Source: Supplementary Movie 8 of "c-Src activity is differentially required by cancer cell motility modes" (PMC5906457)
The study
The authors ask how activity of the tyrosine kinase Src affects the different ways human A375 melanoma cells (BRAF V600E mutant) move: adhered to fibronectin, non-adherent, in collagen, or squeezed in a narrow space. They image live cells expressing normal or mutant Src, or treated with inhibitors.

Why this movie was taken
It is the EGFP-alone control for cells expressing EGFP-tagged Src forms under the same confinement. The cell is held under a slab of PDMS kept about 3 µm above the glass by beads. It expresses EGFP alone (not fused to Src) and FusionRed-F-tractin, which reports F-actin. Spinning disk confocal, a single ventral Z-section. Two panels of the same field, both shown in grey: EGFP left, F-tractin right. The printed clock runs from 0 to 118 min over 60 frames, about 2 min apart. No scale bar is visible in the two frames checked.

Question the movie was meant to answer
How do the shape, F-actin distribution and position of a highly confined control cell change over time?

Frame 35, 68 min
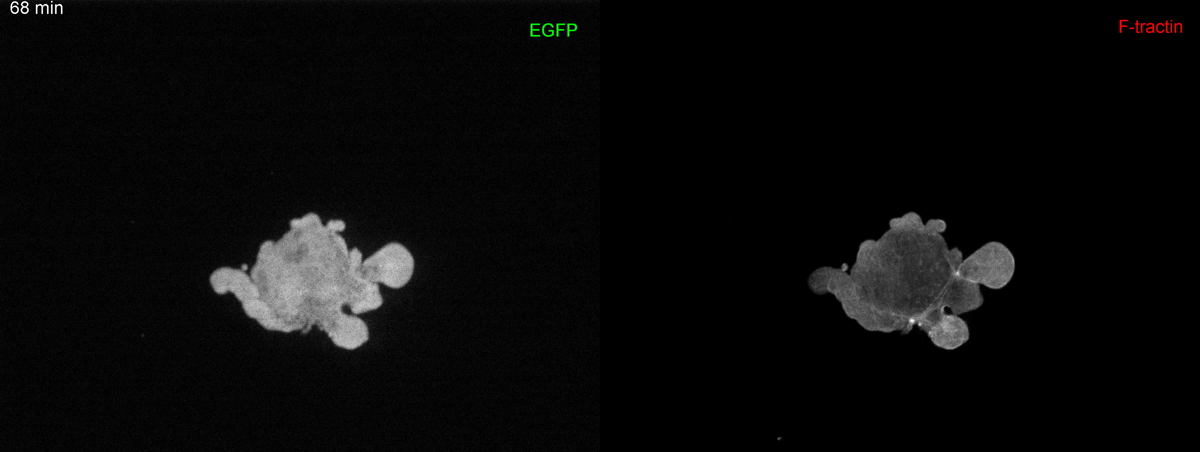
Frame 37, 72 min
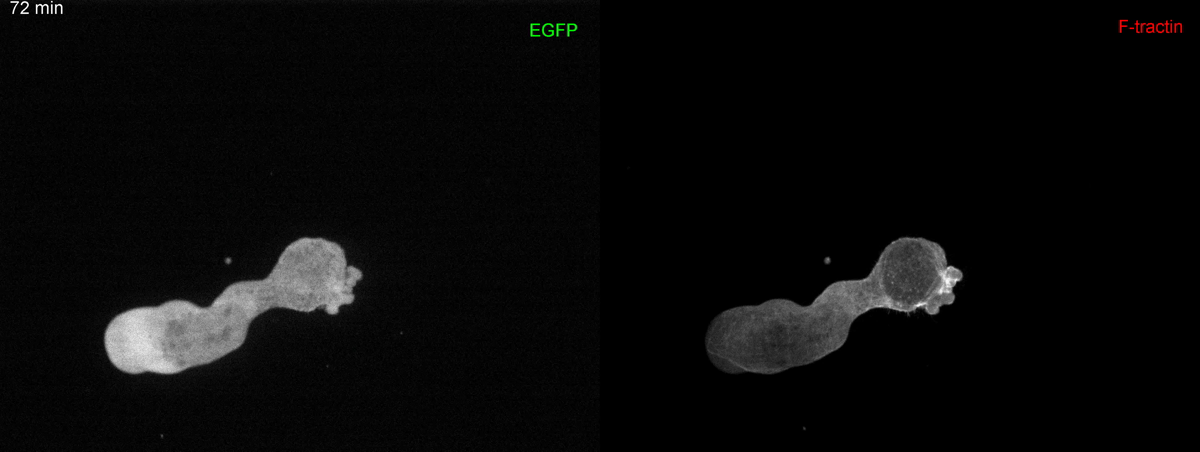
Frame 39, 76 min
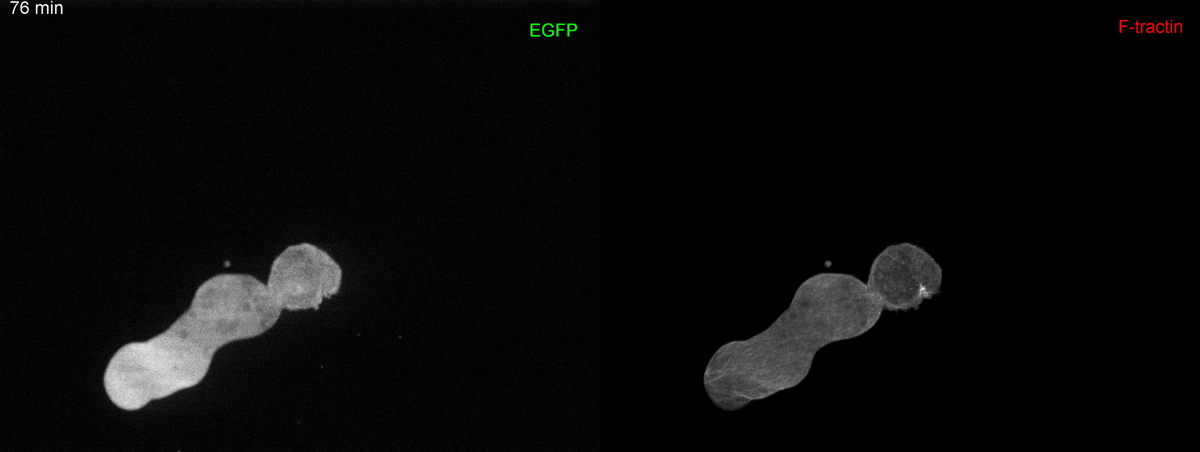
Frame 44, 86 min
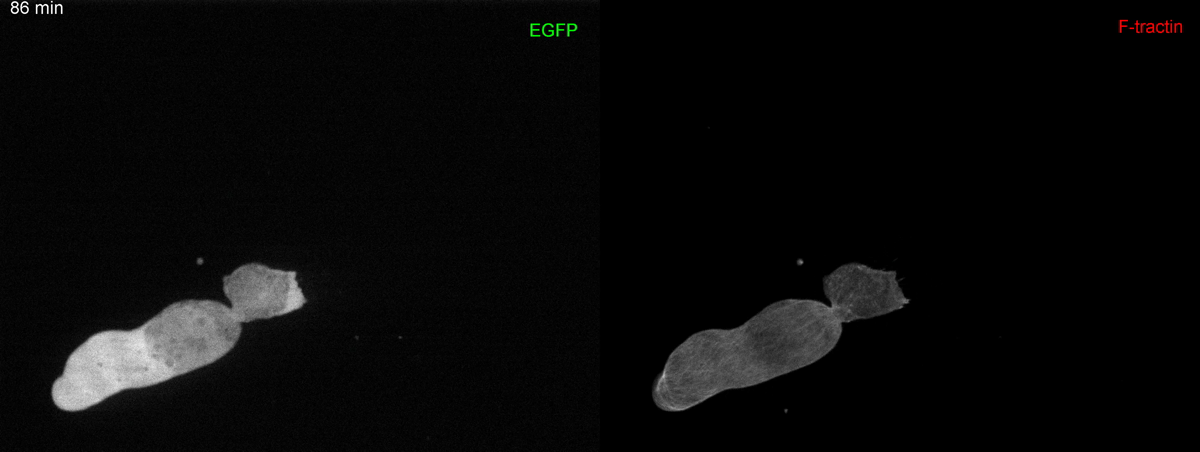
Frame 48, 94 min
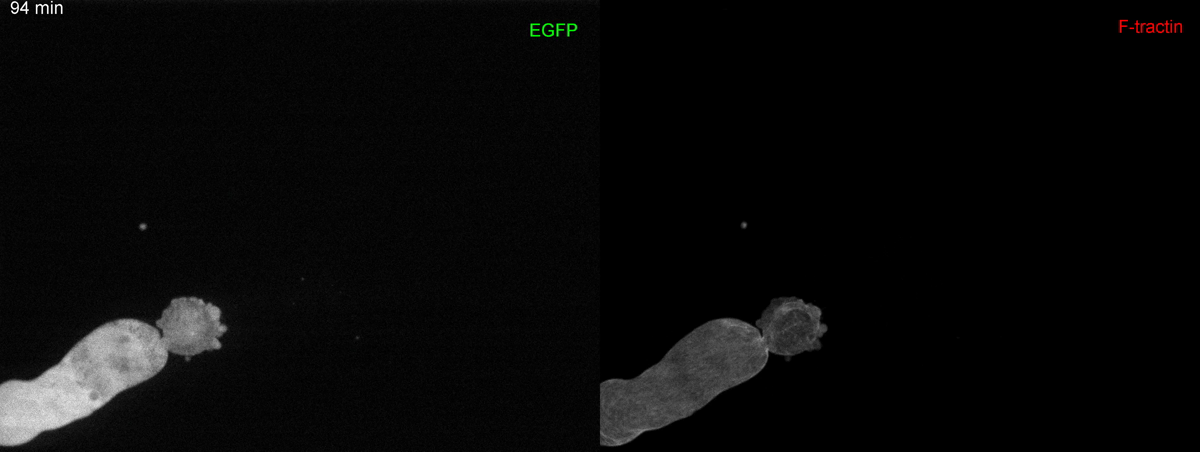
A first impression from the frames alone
The probable nucleus enters the leader-like lobe just before the cell starts to migrate. Seen: EGFP-poor patches lie in the body at 64-66 min. By 72 min the body has shrunk sharply and a rounded EGFP-poorer domain with similar patches lies in the lobe; the neck closes behind it by 74 min, and it travels with the lobe until exit. Earlier work reported leader blebs generally excluding the nucleus [PMC4522647]. Inference: shifting the bulkiest organelle forward may stop the lobe from emptying, because its retreat through a closed neck would be difficult. EGFP alone cannot identify the domain.

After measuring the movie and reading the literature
Nucleus squeezes into leading bleb before cell travels
In two of five squeezed melanoma cells whose nucleus could be followed, the nucleus (inferred, without a DNA marker) slipped through a narrow neck into a large bleb within minutes and the cell then travelled off, but other cells show that this step is not needed for a lasting bleb or slow movement.

The deciding test, a DNA or lamin marker followed in many cells, cannot be run on these movies. 'Nucleus' below is inferred, and cause is untested.

A melanoma cell pressed to about 3 µm sends out large blebs. One, the leader bleb, is thought to pull the cell while the nucleus stays in the body behind. The first reader noticed that in this control cell the nucleus seems to go forward just before the cell leaves. The pixels support that.

For 66 minutes the cell keeps a large body, drifts at about 1.2 px/min and makes and resorbs lobes. Between 70 and 72 min about a third of its projected area moves into a new lobe (4,542 to 10,079 px) at constant total area. The rear of the lobe then holds a sharply bounded, EGFP-dimmer domain (about 0.7 of the tip), and the neck closes behind it by 74 min. The rear body speeds up from about 2 px/min at 74-80 min to about 10 px/min at 86-94 min.

Movie S13 gives the best evidence for what the domain is. It is a central section of a kinase-dead-Src cell in which the nucleus is a smooth paxillin-poor void beside bright endomembranes. Over 52-58 min the void stretches to an aspect ratio of 2.7, threads the neck and rounds up in the lobe, the endomembranes stay in a small rear body, and the cell leaves the field.

So 2 of 5 cells with a followable nucleus show narrow-neck entry, and both then travelled. The other three limit the claim. In S9 the nucleus stays in the body, yet late in the movie a large lobe lasts about 90 min and the cell shifts toward it. In S12 the nucleus slides out of the myosin-lined body into broad bulges and back again. S10 shows no such entry. In S11 one cell shows a similar transfer but moves slowly afterwards, and its nucleus cannot be seen.

Entry is therefore not needed for a lasting lobe. The idea that the nucleus plugs the lobe and stops it emptying is untested and weakened; the nucleus may be a passenger of the flow that empties the body.

The source paper shows the same end shape after Arp2/3 inhibition (Fig. 7a, S4), but no text or figure examined describes nuclear entry. The nearest opened paper says leader blebs 'generally' exclude the nucleus, which leaves room for exceptions. The likeliest prior report could not be opened, so novelty is provisional.

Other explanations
1. Organelle-rich cytoplasm, not nucleus, moves forward in S8. For: no DNA marker; the F-tractin dip is smaller than the EGFP-dim domain. Against: in S13 bright organelles stay behind while the void moves; sharp edge, discrete patches like nucleoli (inference). About 6%.
2. The nucleus stays in the small rear body of S8 (its F-tractin-dark disc, conspicuous in frames 37-38). For: the disc is real. Against: the matching rear body in S13 is full of organelles and has no void. About 4%.
3. Nuclear entry is a passenger of body emptying; lobe/body size or cortex state drives persistence and speed. For: transfer and entry coincide within 2 min; S9 has a lasting lobe without entry; S11 right cell shows transfer (frames 18-22) then only (878,940) to (824,979) over frames 26-46, 40 min. Against: nothing opened excludes it. About 65% as the better causal account.
4. Focus, drift or splice artefact. Against: area conserved, both channels agree, clock continuous, repeats in S13. Under 2%.

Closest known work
Nearest opened: PMC4522647 (searched for 'nucle'). Same A375 line and confined leader blebs; says the large bleb 'generally excluded the nucleus'. Left as new: seeing entry through the neck, its 2-4 min duration and its timing before travel, in 2 cells.

Others opened:
- PMC4328143: stable-bleb zebrafish cells; no passage found on nuclear position in the lobe.
- PMC13364714: leader-bleb stability in melanoma; nuclear position not found by word search.
- PMC12933115: melanoma nuclei under 3 µm confinement; about envelope rupture, not entry into leader blebs.
- PMC8253594: leader blebs and cofilin; nothing on nuclear position found.

Not opened: PMC8684732, an anatomy survey of leader-bleb cells (not available), the likeliest place for a prior report. Memory lead only: an emerin/lamin A study of leader-bleb migration, not found in two searches.

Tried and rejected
- Automatic detection of dark patches was too noisy to show that they move rigidly, so they are not claimed as nucleoli.
- S9 whole-cell mask shrinks with bleaching and follows lobe shape; bright-zone centroid follows organelles, so neither gives a reliable speed.
- S11 thresholding merged touching cells. Its left cell keeps a large body with lobes and shifts slowly left by eye; not measured.
- The 20% drop in S13 void area (about 9,000 to 7,300 px) depends on threshold and focus.
- S13 scale differs from S8; raw speeds are not compared between movies.
- Claim that nuclear entry is required for a lasting leader bleb: rejected on S9. Claim that a forward nucleus cannot return: rejected in general on S12, though S12 has no narrow neck.

